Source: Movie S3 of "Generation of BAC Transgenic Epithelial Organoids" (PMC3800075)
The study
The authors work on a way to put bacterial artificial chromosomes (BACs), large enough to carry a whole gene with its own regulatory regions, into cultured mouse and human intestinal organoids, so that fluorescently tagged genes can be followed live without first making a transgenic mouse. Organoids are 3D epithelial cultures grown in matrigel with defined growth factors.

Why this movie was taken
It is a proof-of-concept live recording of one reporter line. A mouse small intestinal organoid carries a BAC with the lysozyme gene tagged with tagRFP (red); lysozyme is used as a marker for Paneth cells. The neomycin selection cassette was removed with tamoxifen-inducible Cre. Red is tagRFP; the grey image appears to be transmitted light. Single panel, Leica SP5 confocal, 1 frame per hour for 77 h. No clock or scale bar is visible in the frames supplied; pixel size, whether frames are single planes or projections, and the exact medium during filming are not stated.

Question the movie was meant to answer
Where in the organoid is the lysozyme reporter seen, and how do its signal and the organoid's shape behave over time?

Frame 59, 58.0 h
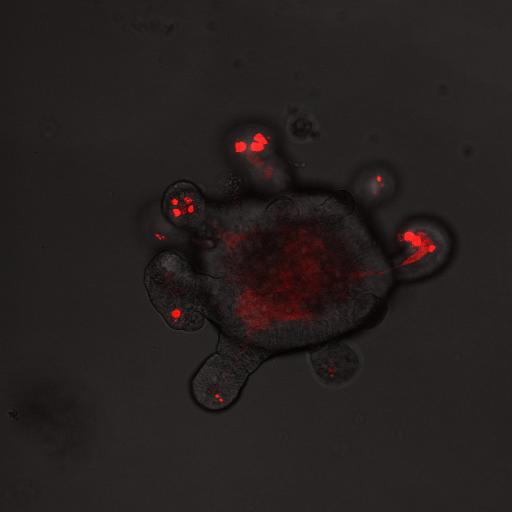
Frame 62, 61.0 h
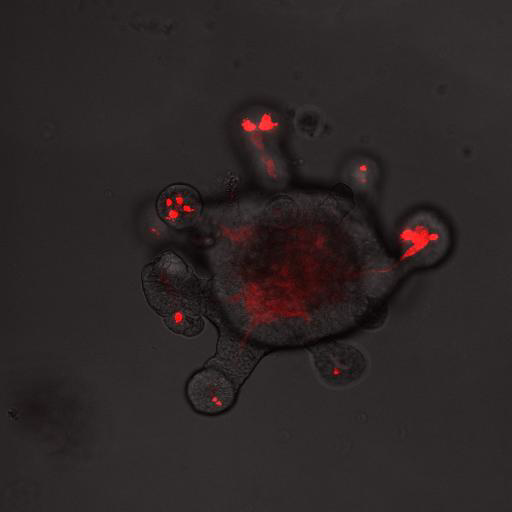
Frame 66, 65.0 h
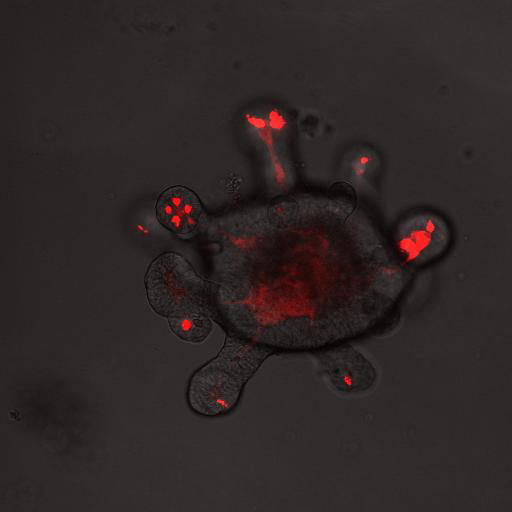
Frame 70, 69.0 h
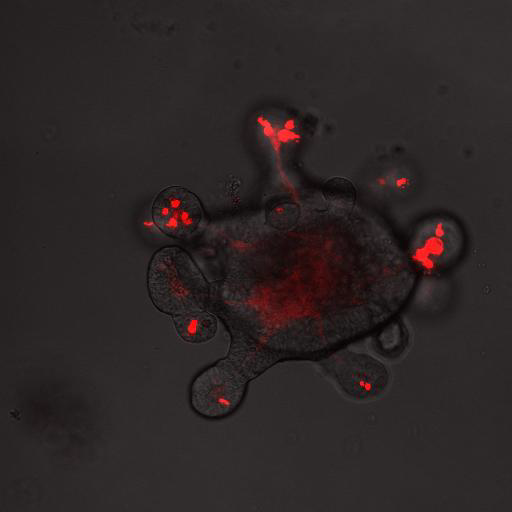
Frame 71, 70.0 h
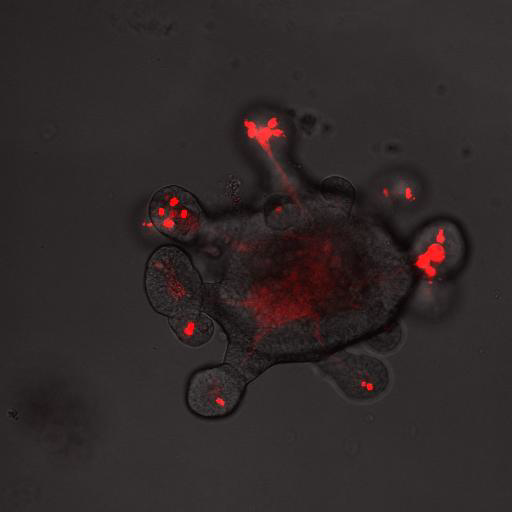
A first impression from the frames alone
A labelled bolus seems to travel down the upper crypt toward the sac before the continuous thread forms. Frames: at about 58-61 h the stalk holds a separate elongated labelled patch with a weak stretch between it and the head clusters. The head moves outward while the patch lies progressively closer to the sac wall. By 63-66 h a thread links the patch to the head, and by 68-69 h the label reaches the wall and is thinner. Established: Paneth cells release lysozyme apically into the crypt lumen. Inference: this may be a plug of secreted lysozyme-tagRFP moving slowly from crypt to sac over several hours, and so one of the few hints of flow direction in the movie. Alternatives are a slender labelled cell, or a tilting lumen gradually entering the focal plane.

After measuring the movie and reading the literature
Lysozyme clump creeps toward the crypt mouth
In one crypt of one mini-gut, a clump of red-tagged lysozyme kept its relative place in the stalk for about four hours and then moved to the crypt mouth over about five more, which fits slow outflow of Paneth-cell secretion but was not separated from movement of the crypt wall itself.

What could not be tested comes first. There is no membrane marker, z-stack or trackable epithelial landmark, so whether the red label lies in the crypt lumen, and whether it slides past the crypt wall or rides with it, stays open. The evidence is one clear event in one crypt; of three stalks given a kymograph, one shows it, one is ambiguous and one is uninformative. The two other movies carry no lysozyme label.

Paneth cells release lysozyme into the crypt lumen, and it must eventually leave. In the upper crypt, a red patch lies in the stalk below the labelled head in frames 60-69, joined by a dim neck. In frames 60-64 the head moves outward and the patch keeps 0.59-0.61 of the head-to-wall distance: stretching, not travel. In frames 65-69 the fraction climbs to 0.89 and the gap to the wall closes from 27 to 8 px while the wall row stays within a few pixels. Fixed boxes peak in order, mid-stalk at frame 65, foot at 69, sac entry at 74, and this order survives most box shifts (902 of 1,000).

Several measurements cut against a simple travelling bolus. Its apparent birth at frame 59 coincides with a focus step, with blurred red already present. Its signal more than doubles and then falls, so it is not a closed parcel. The fraction correlates with sac-wall sharpness (rho 0.66), though hourly changes do not. Brightening at the sac entry is not unique: one of two neighbouring wall boxes also brightens late, possibly from another crypt. Arrival at the mouth is therefore seen; discharge into the sac is only suggested by the axial thread meeting sac-side red.

The best reading is cohesive secretion in the lumen that ends up nearer the sac. Narrowing of the stalk where the patch had been fits a lumen emptying. Cohesion is inferred: injected fluorescein reached enteroid Paneth surfaces immediately. A conveyor-like movement of the epithelium is a live rival; a labelled cell is less likely; focus and tilt explain the onset and part of the noise.

The source paper's passages and all three figures show Paneth-cell location and growth, not this. Stimulated release into enteroid lumens is known from PMC6389922. What is left as new is one slow, unstimulated shift along a stalk; Farin 2014 could not be opened. This is a modest lead needing z-stacks, a membrane label and bleaching.

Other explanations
1. Conveyor (about 35%): luminal material or a labelled cell carried by epithelium moving or stretching from crypt to sac. For: fixed fraction in frames 60-64, slow speed (at most about 7 px/h), stalk lengthening. Against: the fraction later rises while the wall row stays put, but the epithelium was not tracked. Not excluded.

2. Labelled Paneth cell or shed cell (10-15%). For: compact patch in frames 60-61. Against: it elongates, joins the head by a thin axial thread and smears; no cell outline seen, though transmitted light is out of focus.

3. Tilt or focus sweep (15-20% as the whole account; likely for the onset). For: focus step at frames 58-59, head sways about 10-20 px between some hours, signal rises then falls, fraction correlates with sac-wall sharpness. Against: fraction does not follow head x hour to hour (rho -0.04) and advances through opposite sways.

4. Compression or display artefact (under 3%): chroma blocks are visible, but the patch is many pixels wide and present in ten consecutive frames.

Percentages are judgements; rival 1 overlaps the best explanation, since luminal label could ride the conveyor.

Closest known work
Nearest opened: PMC6389922 (passages). Time-lapse of enteroid Paneth cells releasing granules into the lumen, mostly within 10 min of carbachol, with refilling over 21 h. Same: live release into crypt lumen. Differs: stimulated, DIC of granules; the passages read do not follow material along the crypt to the sac. Left as new: an hours-long, unstimulated shift of lysozyme label along one crypt stalk (n = 1).

PMC6155010 (passages opened): in vivo two-photon imaging of Paneth degranulation by granule counts; no down-crypt transit in the passages read.

PMC4076587 (my recalled id for Farin 2014, J Exp Med, cited as ref 10 in PMC6389922): not available. Its title concerns Paneth extrusion and release, so an overlap is unchecked.

PMC11999871 (title and opening only): lumen volume and crypt shape, not secretion transit.

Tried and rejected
Straight-down ridge tracking lost the swaying stalk and was replaced by geodesic paths. Large-box registration was dominated by the organoid in several frames, so debris boxes were used; those marks may sit in the optics rather than the gel, so they bound frame drift only. The automatic patch pick is wrong in frames 57-59 (head skirt) and unreliable after frame 70; not used. Mass conservation failed. Specific sac entry was weakened by a right-wall control box. Focus proxies gave mixed results. The neck minimum lies below the patch in frame 60 (row 179) and above it in frames 67-70 (rows 158-170), but dark-edge widths are coarse. Right and lower-left crypts gave no clean replicate. Epithelial tracking was not possible. Seven searches on Paneth secretion or luminal transport returned no title or opening describing slow plug transit.

